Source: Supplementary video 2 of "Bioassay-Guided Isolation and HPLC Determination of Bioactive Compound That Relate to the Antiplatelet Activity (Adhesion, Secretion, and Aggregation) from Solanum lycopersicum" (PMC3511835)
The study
The authors fractionate ripe tomato fruit, and test an aqueous extract and adenosine on human platelet function, including in whole blood flowing through microfluidic channels.

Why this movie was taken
It is the negative control (blood preincubated with 0.9% saline for 1 h) for the flow experiments. Citrate-anticoagulated human blood containing calcein-AM (4 µM, fluorescent dye used to visualise platelets; shown as white on black) is perfused through a BioFlux channel coated with collagen (200 µg/mL) and blocked with BSA, at a wall shear rate of 1000 s⁻¹ for 10 min. Single panel, inverted fluorescence microscope, field in the middle of the channel's viewing window. Methods give 30 frames per min, but a figure legend mentions 30 s intervals, so the frame interval is uncertain. No clock or scale bar; recorded field area stated as 237,900 µm².

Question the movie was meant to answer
Without any test compound, what do the labelled platelets do on the collagen-coated surface under flow, where in the channel, and how does the fluorescent area change over time?

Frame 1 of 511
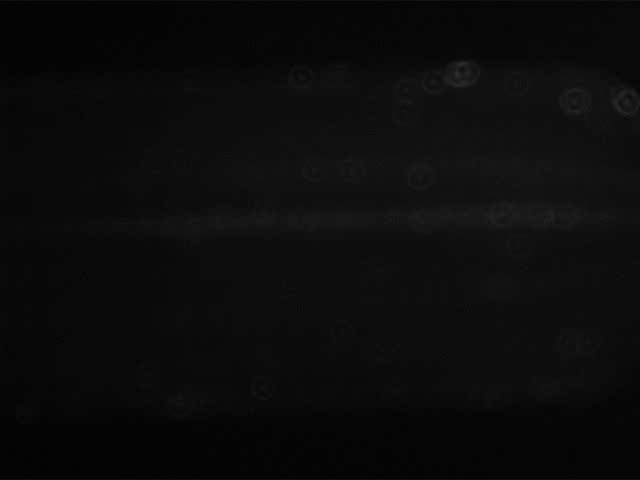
This is a model of a vessel wall that has lost its endothelium: human whole blood flows over fibrillar collagen at an arterial-type wall shear rate. In other work, von Willebrand factor from plasma binds the collagen and catches passing platelets through GPIb, slowing them; GPVI and α2β1 then engage collagen, and the platelets activate, release ADP and thromboxane, and bind one another through αIIbβ3 to build thrombi. Red cells help by crowding platelets toward the wall. Cell esterases turn calcein-AM into trapped fluorescent calcein, so signal reports intact labelled cells, including leukocytes, rather than activation itself. With saline alone, this run shows how much adhesion and aggregation the blood achieves uninhibited.

At the start, the collagen is nearly free of platelets. Diffuse fluorescence, probably from labelled blood and free dye, fills the channel between its dark side walls, and only scattered cells stand out, the brightest near one wall. Their ring shapes suggest defocus, so their size cannot separate single platelets from leukocytes or small clumps. A faint band runs along the flow axis near mid-channel; it may be cells streaming past or an early line of deposition. One frame cannot tell attached from moving cells, but no large thrombus is present.

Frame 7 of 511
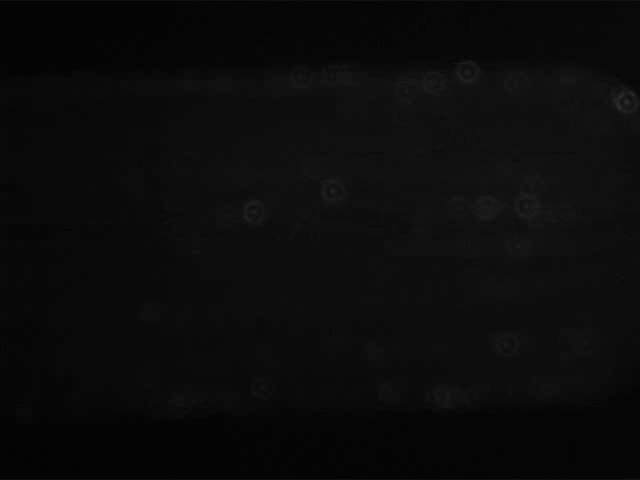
Platelet capture on the collagen is starting, and arrest and loss are both visible. Several labelled cells hold the same places as at the start, mostly along the upper side wall, so these are arrested against the flow. New cells now sit near mid-channel, in the lower half and along the lower wall; these frames hold only two separate pictures of the channel, so whether the newcomers stay cannot yet be judged. Others have gone, including a very bright one near the upper wall and one from mid-channel.

This turnover fits von Willebrand factor–GPIb tethering, whose bonds form and break quickly, with only some cells going on to firm integrin-mediated arrest; that step is inferred, and the brightest cells could be leukocytes. The side walls may retain cells because flow is slower there. No cluster has clearly grown, so platelet-to-platelet recruitment is not yet evident.

The mid-channel band has vanished, so it was probably fast-moving labelled cells blurred along the flow, not early deposition.

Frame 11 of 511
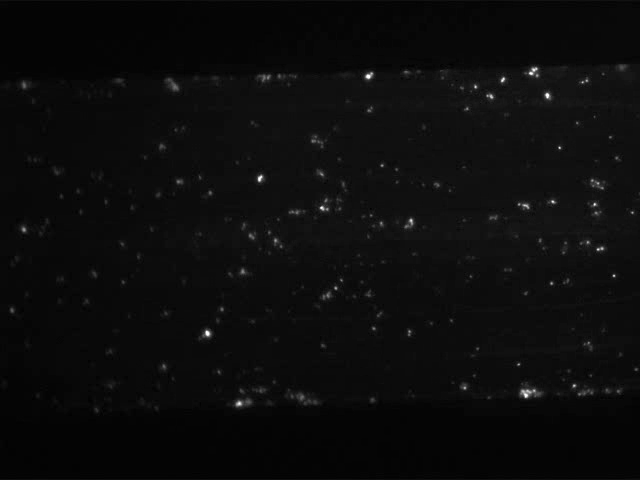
Platelets are now resolved on the collagen as many small points and compact groups, scattered across the channel floor and denser in patches along both side walls. The focus was reset and the field apparently shifted, since ring patterns became sharp points and the channel's curved edge left view, so the sudden rise in number and brightness cannot be read as a burst of adhesion.

The smallest points fit single platelets, the pairs, short rows and multi-point clusters fit platelets caught side by side, and the few large bright bodies could be aggregates or leukocytes. Clustering could mean early αIIbβ3-mediated recruitment by activated platelets, or simply local collagen fibres offering many binding sites; one sharp frame cannot separate these, nor show which cells are firmly arrested.

My earlier picture of nearly bare collagen with adhesion mainly at the walls was probably too sparse, because the defocused view hid small platelets.

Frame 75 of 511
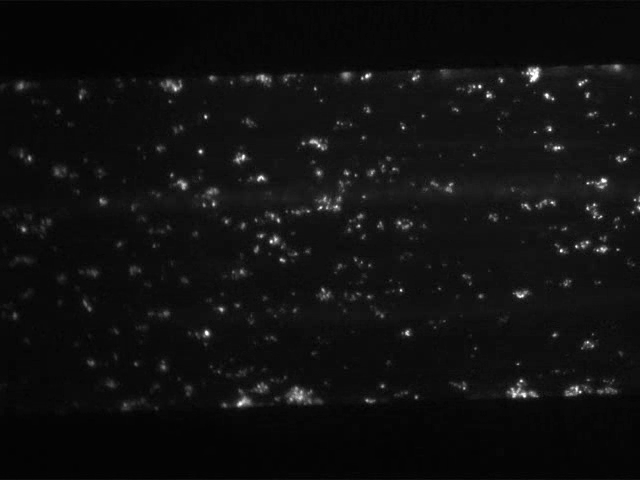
Platelets are now accumulating steadily on the collagen, as new arrests and additions to occupied sites outpace losses. With focus and field roughly constant over most of this interval, the rise is real deposition, without a sudden burst. The mid-channel cluster and those on both side walls keep their places and gain points, most clearly along the lower wall, while new groups appear on previously empty floor.

Small points and pairs also creep along the flow axis in short steps, almost always away from the curved end seen at the start (55 steps against 5), while the channel stays still. Blood therefore probably flows from that end, and the creep fits platelets translocating on GPIb bonds before integrins fix them. About two-thirds of new points are still there in the next image, so arrest is often brief; bright bodies near the upper wall last one or two images, while another in the lower half persists without growing and could be a leukocyte.

Growth next to arrested platelets fits recruitment by ADP and thromboxane with αIIbβ3 bridging, though collagen fibres with many binding sites could give the same pattern. Most clusters still resolve into separate points, so they are probably thin patches. Deposition spans the whole channel width, with the largest clusters at the walls.

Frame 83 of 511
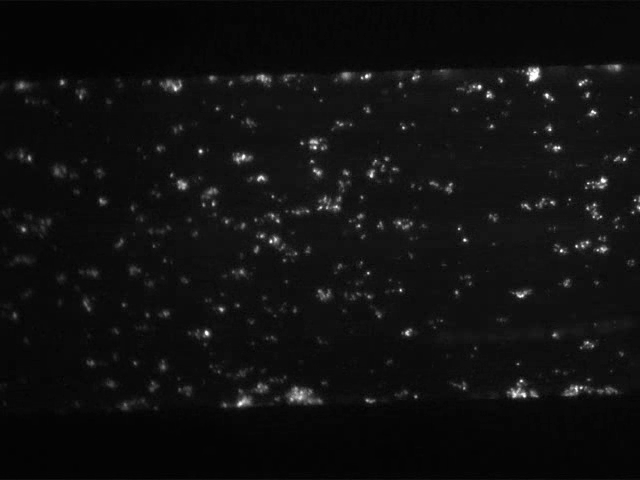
Deposition continues as slow, piecemeal capture, with platelets arriving singly and existing clusters acting as anchors. A bright cell arrests on bare floor right of mid-channel by frame 78 and holds its place almost exactly. By the current frame a second point sits beside it. This could be the start of a cluster, with the first platelet helping to catch the next, but both may simply have found the same collagen fibre.

The group just above mid-channel gains a bright point, and the nearby cluster closer to the upper wall fills in, while the wall clusters hold firm and change little. Some isolated points disappear, so losses seem to fall mostly on lone platelets. That would fit weaker, GPIb-dependent tethers for single cells and integrin-stabilised contacts in groups, though the dye cannot show which receptors are engaged.

The faint mid-channel band fades within a few frames and another appears in the lower half, supporting passing labelled cells rather than deposition.

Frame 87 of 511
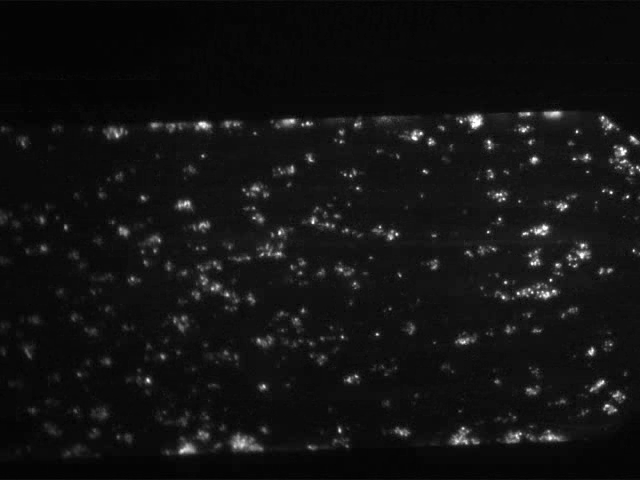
Platelets are consolidating at occupied sites while a lone one is lost. The view slid along the channel just before the current frame, so I matched clusters by their neighbours. Nearly all hold their relative places, so they are firmly arrested. The frames before the move repeat a single image, so they say nothing about stability. After it, three separate groups near mid-channel have become one nearly continuous, multi-point patch along the flow, and a stretch of the upper wall has filled in. Over the shared floor, occupied area rises from about 6% to 8% in one step, roughly ten times the usual gain; sharper focus explains part of it, but unrecorded time has probably also passed, and no rate can be read from it.

Filling gaps between anchored groups fits ADP- and thromboxane-driven recruitment with αIIbβ3 bridging, although a shared collagen fibre could also align them. The bright lone cell I suggested might seed a cluster has gone, and only a faint point remains beside its site, so it did not become a stable anchor.

The dense groups along the channel's curved end have come back into view; they are not sudden adhesion, and they bias any whole-field area measurement.

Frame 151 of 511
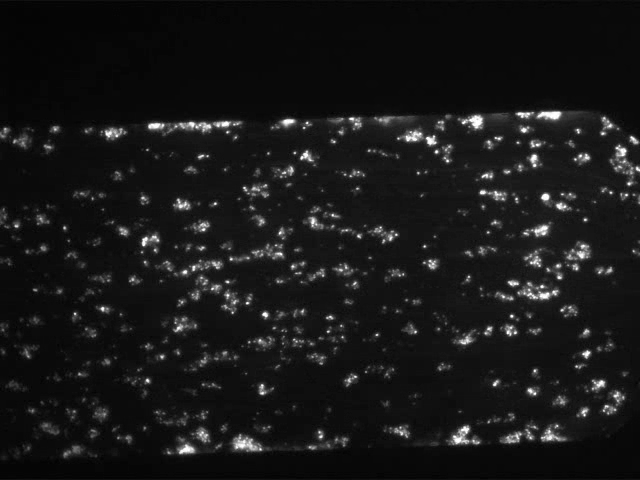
Platelet deposition is still rising steadily, now by thickening and linking of established clusters as well as new arrests on bare collagen. Most clusters keep their places while gaining points, and the beaded groups along the upper wall merge into a nearly continuous strip. On the floor, groups around mid-channel extend and join mainly along the flow axis. That fits activated platelets catching others that pass close to them, probably through αIIbβ3 with ADP and thromboxane. Small points still creep downstream, away from the curved end, in short steps, so platelets sliding until they meet an anchored group may also draw patches out along the flow; flow-aligned collagen would look similar. Clusters still resolve into points and much floor stays bare, so these look like patchy, thin aggregates. Sharper focus than in the previous frame accounts for some of the apparent gain.

A large, smooth, bright cell arrests early beside a small group toward the channel's curved end. It recruits no obvious cluster, and late in the interval slips slightly downstream while its neighbours stay fixed. It is probably a leukocyte on looser bonds, so fluorescent area is not purely platelet.

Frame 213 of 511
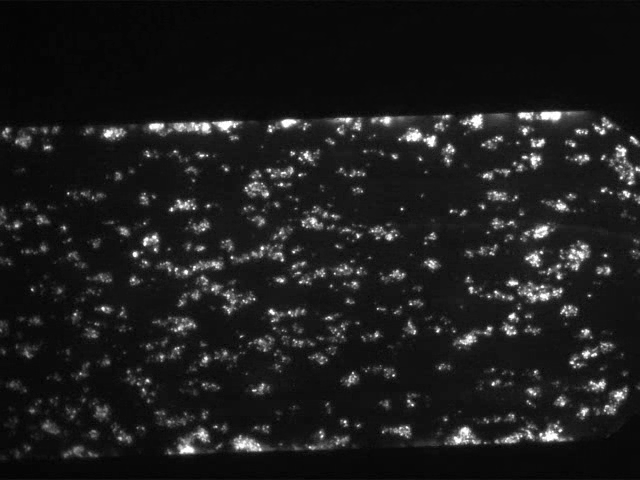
Platelets keep building on the existing patches, and little of the established deposit is lost. Nearly every cluster holds its place. Near the curved end, a mid-channel patch gains points and extends along the flow axis on its side away from that end, while its rounded neighbour fills in. Separate groups nearer the lower wall become denser, and the upper-wall strip thickens and lengthens. Gains are gradual. They fit local recruitment through αIIbβ3, probably sustained by ADP and thromboxane, but growth limited to collagen fibres remains possible. Bare floor persists between patches that still resolve into points, so there is no sign of a large occlusive thrombus.

The large cell I called a probable leukocyte leaves early, without taking its neighbours, which supports looser bonding. Other bright bodies briefly lodge beside clusters and vanish, one drawn out along the flow, leaving the patches intact. These could be leukocytes or small passing aggregates; a further bright body, left of mid-channel, arrests and stays.

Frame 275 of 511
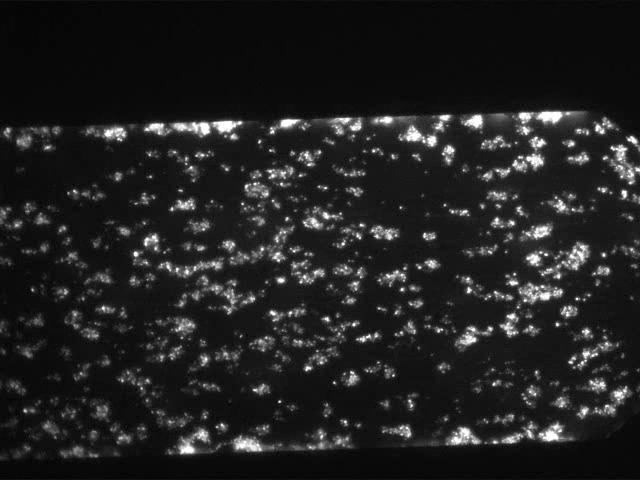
Platelets are still being added at about the same pace as before, mostly at sites already occupied, so the deposit is thickening more than spreading. About four-fifths of newly covered floor lies within a few micrometres of an existing patch, where a random spread would put about half. Below the upper wall toward the curved end, separated groups gradually join into a beaded chain, whose end nearer the curve, probably the upstream one, gains a bright cluster late in the interval. The upper-wall strip also fills in. Most established patches hold their places, consistent with stable integrin-mediated adhesion.

One small loose group between mid-channel and the curved end becomes compact and brighter, between one image and the next. Actomyosin contraction pulling platelets together could explain this, but so could loss of its outer cells with new arrivals at its core.

A lone point in the largest bare area persists without growing. So some single platelets arrest firmly, and arrest alone does not guarantee recruitment. That area's continued emptiness suggests uneven collagen, strengthening the substrate explanation for patchiness without excluding ADP and thromboxane. The bright body left of mid-channel also stays. A mid-channel streak that comes and goes fits passing labelled cells.

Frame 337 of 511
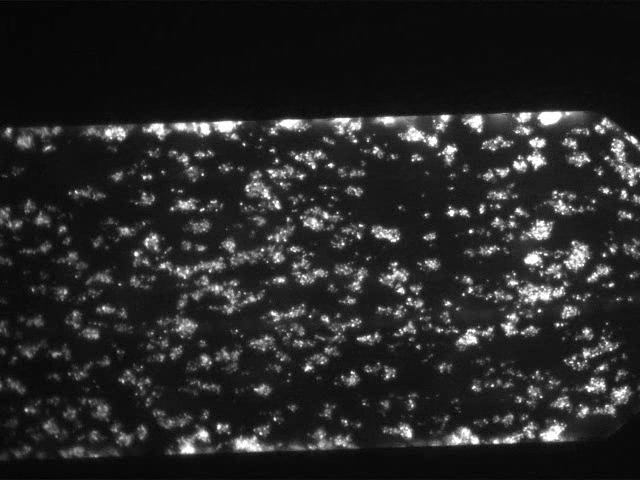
Platelet deposition continues at a modest pace, mostly as additions to anchored patches, which nearly all hold their places. Left of mid-channel, two neighbouring groups below the upper wall gain points along the flow axis, and the upper-wall deposit nearest the curved end becomes thicker and rounder. A short beaded row beside the large bare area gathers into two tight clumps. Actomyosin-driven contraction is possible, but exchange of platelets could look the same.

One cluster toward the curved end changes differently: abruptly, midway through the interval, a smooth bright body appears over it and stays, dimming slightly, while its neighbours change little. Gradual platelet recruitment would not give this step; more likely a leukocyte or preformed aggregate lodged there. In other work, leukocytes can bind activated platelets through PSGL-1 and P-selectin, yet active αIIbβ3 on collagen thrombi suppressed leukocyte adhesion at this same shear rate (PMC10443630), so a preformed aggregate is at least as likely. The dye cannot show which.

A few new points enter the bare area without seeding a clear patch, so it can capture platelets, only poorly. This weakens the idea that it wholly lacks collagen.

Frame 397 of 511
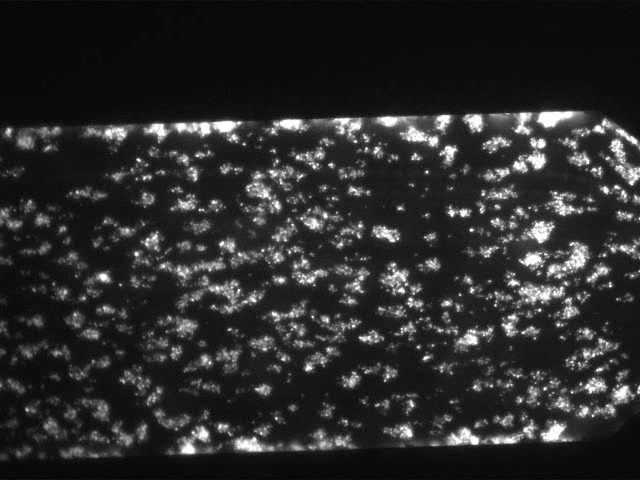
Platelets are still being added slowly, mainly at the edges of anchored patches, while most of the deposit holds. The clearest gain is toward the curved end. A rounded cluster there adds points stepwise on the side facing its bright neighbour, probably its downstream side, becoming a crescent that nearly bridges the gap. Growth into space between two aggregates fits capture by activated platelets, probably through αIIbβ3 and local ADP and thromboxane, although disturbed flow between the two could also help retain cells.

The bright neighbour, which I read as a lodged leukocyte or preformed aggregate, stays but looks more granular. Platelets may be collecting on it, or it may be flattening; its persistence does not settle its identity.

The upper-wall aggregate nearest the curved end also enlarges along the wall, consistent with continued thrombus growth there. The large bare area remains sparsely occupied and its two tight clumps barely change, so arrest still does not ensure recruitment. Toward the opposite end, a bright body lands abruptly on an occupied site by frame 393 and is in the same place in the next image, so it has arrested, at least briefly.

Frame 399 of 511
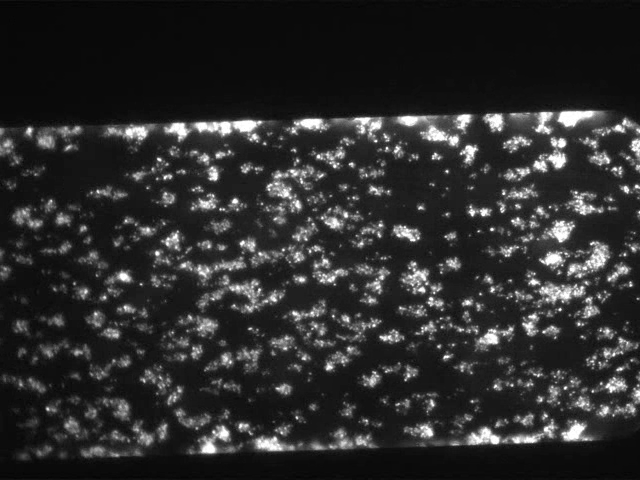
Platelets did essentially nothing new over these two frames, and the deposit is mechanically stable. Every cluster, along with the channel walls, displaced together by the same amount from one image to the next. That is the field moving along the channel, not platelets sliding downstream, because clusters dragged by flow would move relative to the walls and at different rates.

Matched by their neighbours, the crescent-shaped aggregate, its bright companion, the upper-wall aggregate and the two tight clumps keep their shape and spacing, as firm integrin-mediated adhesion would predict. One bright point appears beside a group below the upper wall, away from the curved end; this may be a single new arrest. Groups newly visible at that end, and those lost at the curved end, reflect the move, so whole-field area is not strictly comparable across it.

The bright body that landed toward the end away from the curve stays fixed among its neighbours through the move, which supports firm arrest.

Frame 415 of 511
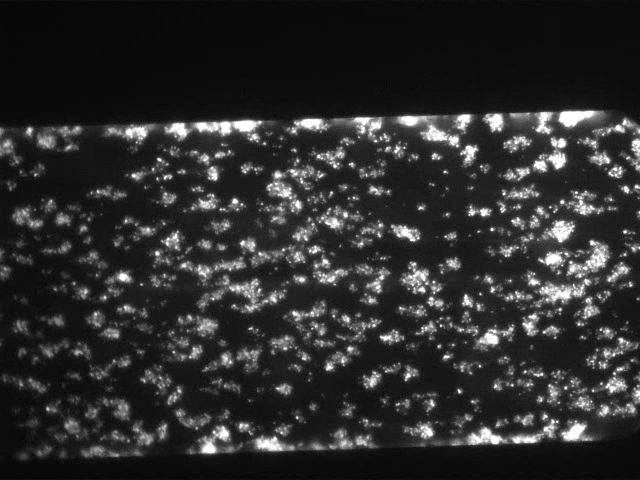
Platelets are still arriving one or a few at a time, and the established deposit barely changes. The field is steady over this interval, so these small gains are real. Toward the curved end, a small loose group below mid-channel gains a bright point late and keeps it, and a little rounded group nearer the upper wall fills in. A single point also appears on bare floor in the lower half in the last frame, too recently to call firmly arrested.

The crescent-shaped aggregate, its bright companion and the tight clumps hold shape and position, and the gap between the first two does not close further. Large patches are therefore not growing faster than small ones here, as strongly self-amplifying ADP and thromboxane recruitment might predict, though the interval is short. Deposition is probably limited by how often a passing platelet meets a site that can hold it. Nothing embolises visibly, consistent with integrin-stabilised contacts.

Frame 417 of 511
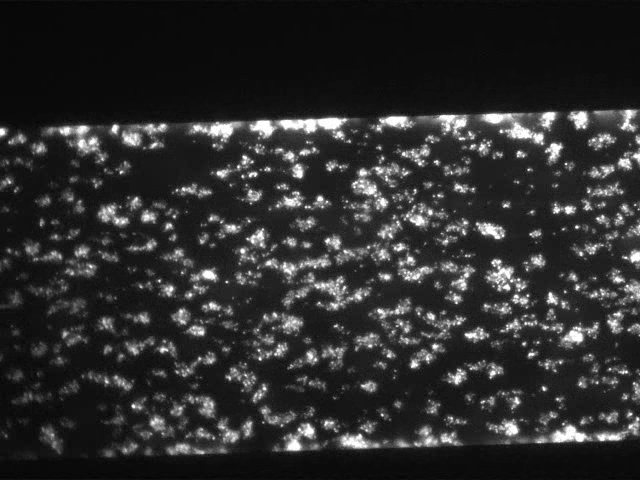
The platelet deposit stays intact, with no clear growth or loss across these frames. The channel walls and every cluster displace together between the first two frames and then stop, so the field moved along the channel again, toward the end away from the curve. The two tight clumps, the bright oblong patch near the bare area and the upper-wall strip keep their shape and spacing, as expected of aggregates held by integrins against flow. The arrested bright body also holds its place. A lone point in the lower half, probably the recent arrival I noted, is still there, which favours arrest over passage.

The crescent, the large upper-wall aggregate and other dense groups have left view, so any fall in fluorescent area would not mean embolisation. The stretch newly in view carries similar patchy clusters, so this pattern is not peculiar to the curved end; their dimmer, softer look probably reflects edge illumination or focus rather than fewer platelets.

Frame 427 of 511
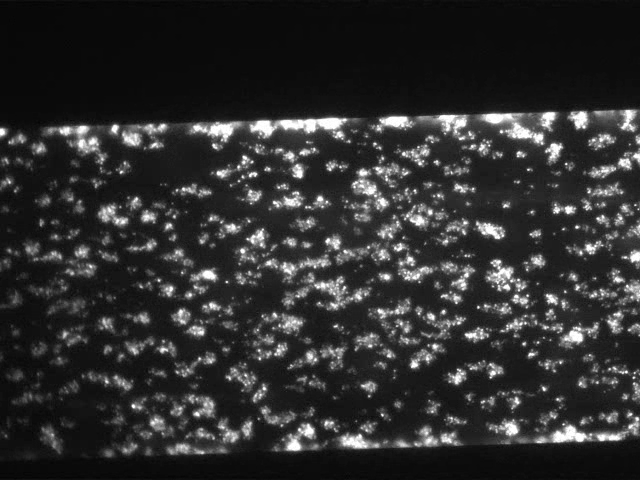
The platelet deposit stays firmly anchored and gains only a little in a steady field. The upper-wall strip, the bright oblong patch, the two tight clumps and the arrested bright body keep their positions and outlines, and so do the looser groups between mid-channel and the lower wall: gains there slightly exceed losses, as in the images before the move. Loosely packed groups therefore resist this shear about as well as dense ones, which suggests that most of their platelets are already held by integrins rather than by GPIb alone.

The one clear local change is around the lone arrested point in the lower half. Points appear in line with the small group on its downstream side, and a thin beaded row then nearly joins the two. It could be a short string of platelets caught one behind another, or membrane drawn out by flow from an anchored cell; the dye cannot separate these.

An elongated bright body with a faint tail along the flow shows beside the large bare area in one image and is gone in the next, so it was caught only briefly or was passing. The bare area gains no lasting cluster, and a faint haze along the flow across it is probably passing labelled blood.

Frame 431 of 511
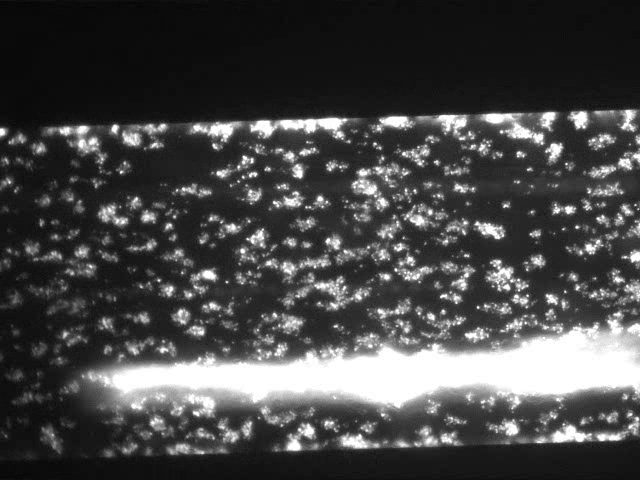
A very large, very bright labelled body is in the lower half of the channel. Platelets did not build it there: it is absent at frame 427 and by 430 spans most of the field along the flow axis, about 15% of the channel's width. Frames 430 and 431 show the same single image, so its unchanged outline is no evidence that it is held. Its long edges follow the flow, one end is rounded, and fainter streaks from passing cells run parallel to it in the same image. It is therefore most likely a large clump in transit, smeared along its path during the exposure: an embolus of aggregated platelets, perhaps with leukocytes, shed from a deposit upstream. A long strand or a coated fibre, moving or briefly snagged, remains possible, and slight bulges along its edges are not explained by simple smearing. Fibrin is less likely in citrated blood, but calcein cannot exclude it.

Clusters on either side keep their positions, so the deposit withstands it; those beneath are hidden by its glare, not necessarily lost. Fluorescent area jumps here for reasons other than local adhesion.

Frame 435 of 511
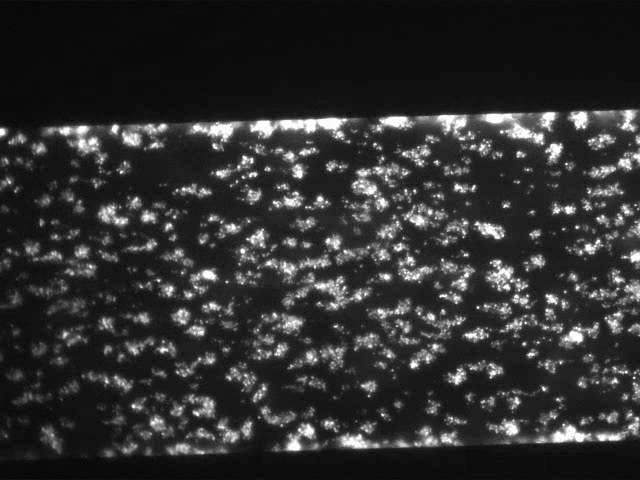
The large bright body has gone by frame 434, and the platelets beneath it are unchanged. It shows in only one image of the series, in frames 430 to 433, with none of it in the image before or after. It therefore probably passed through, or at most paused, rather than lodging and tearing free; its makeup remains unknown.

The clusters along its track match those seen just before it, group by group, and agree as closely as clusters elsewhere on the floor. Occupied area under the track is 25% both before and after. The thin beaded row and the compact bright cluster near its former upper edge were already there, so neither was left behind by it. It neither stripped platelets nor shed a visible fragment. That is what firm integrin-mediated adhesion would predict if it brushed the surface, but it may have travelled above the floor without touching it, so this is not a strong test of the bonds. The drop in fluorescent area is the body leaving, not collapse of the deposit.

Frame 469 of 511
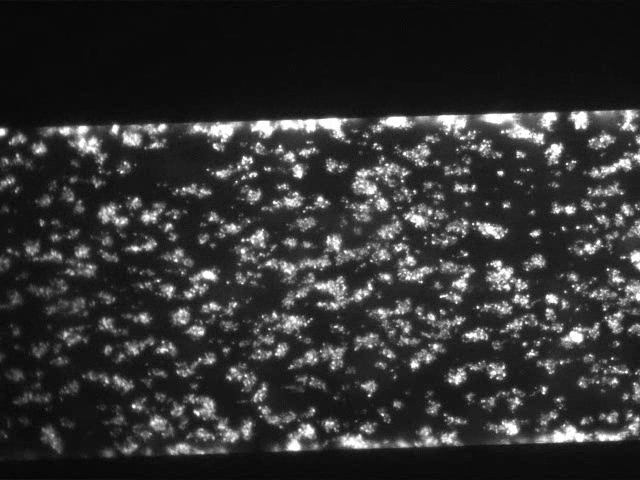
Platelet deposition is spreading more slowly here but has not stopped. Newly covered area per image is about two-thirds of that over frames 337 to 396 and well under half of the early rate, while mean brightness still climbs at about three-quarters of the pace over frames 337 to 396, so existing patches go on thickening. About 40 new points still appear per image, and most persist into the next. With the field steady, the upper-wall strip, the bright oblong patch, the two tight clumps and the arrested bright body all keep their places.

A clear addition is a bright point on the large bare area below the upper wall. It is present by frame 458 and keeps its place through 469, so it is an arrested cell, though too bright to call confidently a single platelet. No cluster has formed around it. Nearby, separate groups join into a more continuous flow-aligned strip, which fits platelet-to-platelet capture through αIIbβ3.

Slower spreading could simply mean that arriving platelets now meet occupied floor more often; fewer accessible collagen sites, waning ADP and thromboxane signalling, or losses balancing arrivals are other possibilities, and dye fading could hide small gains. No body comparable to the large transient one is seen again in this interval.

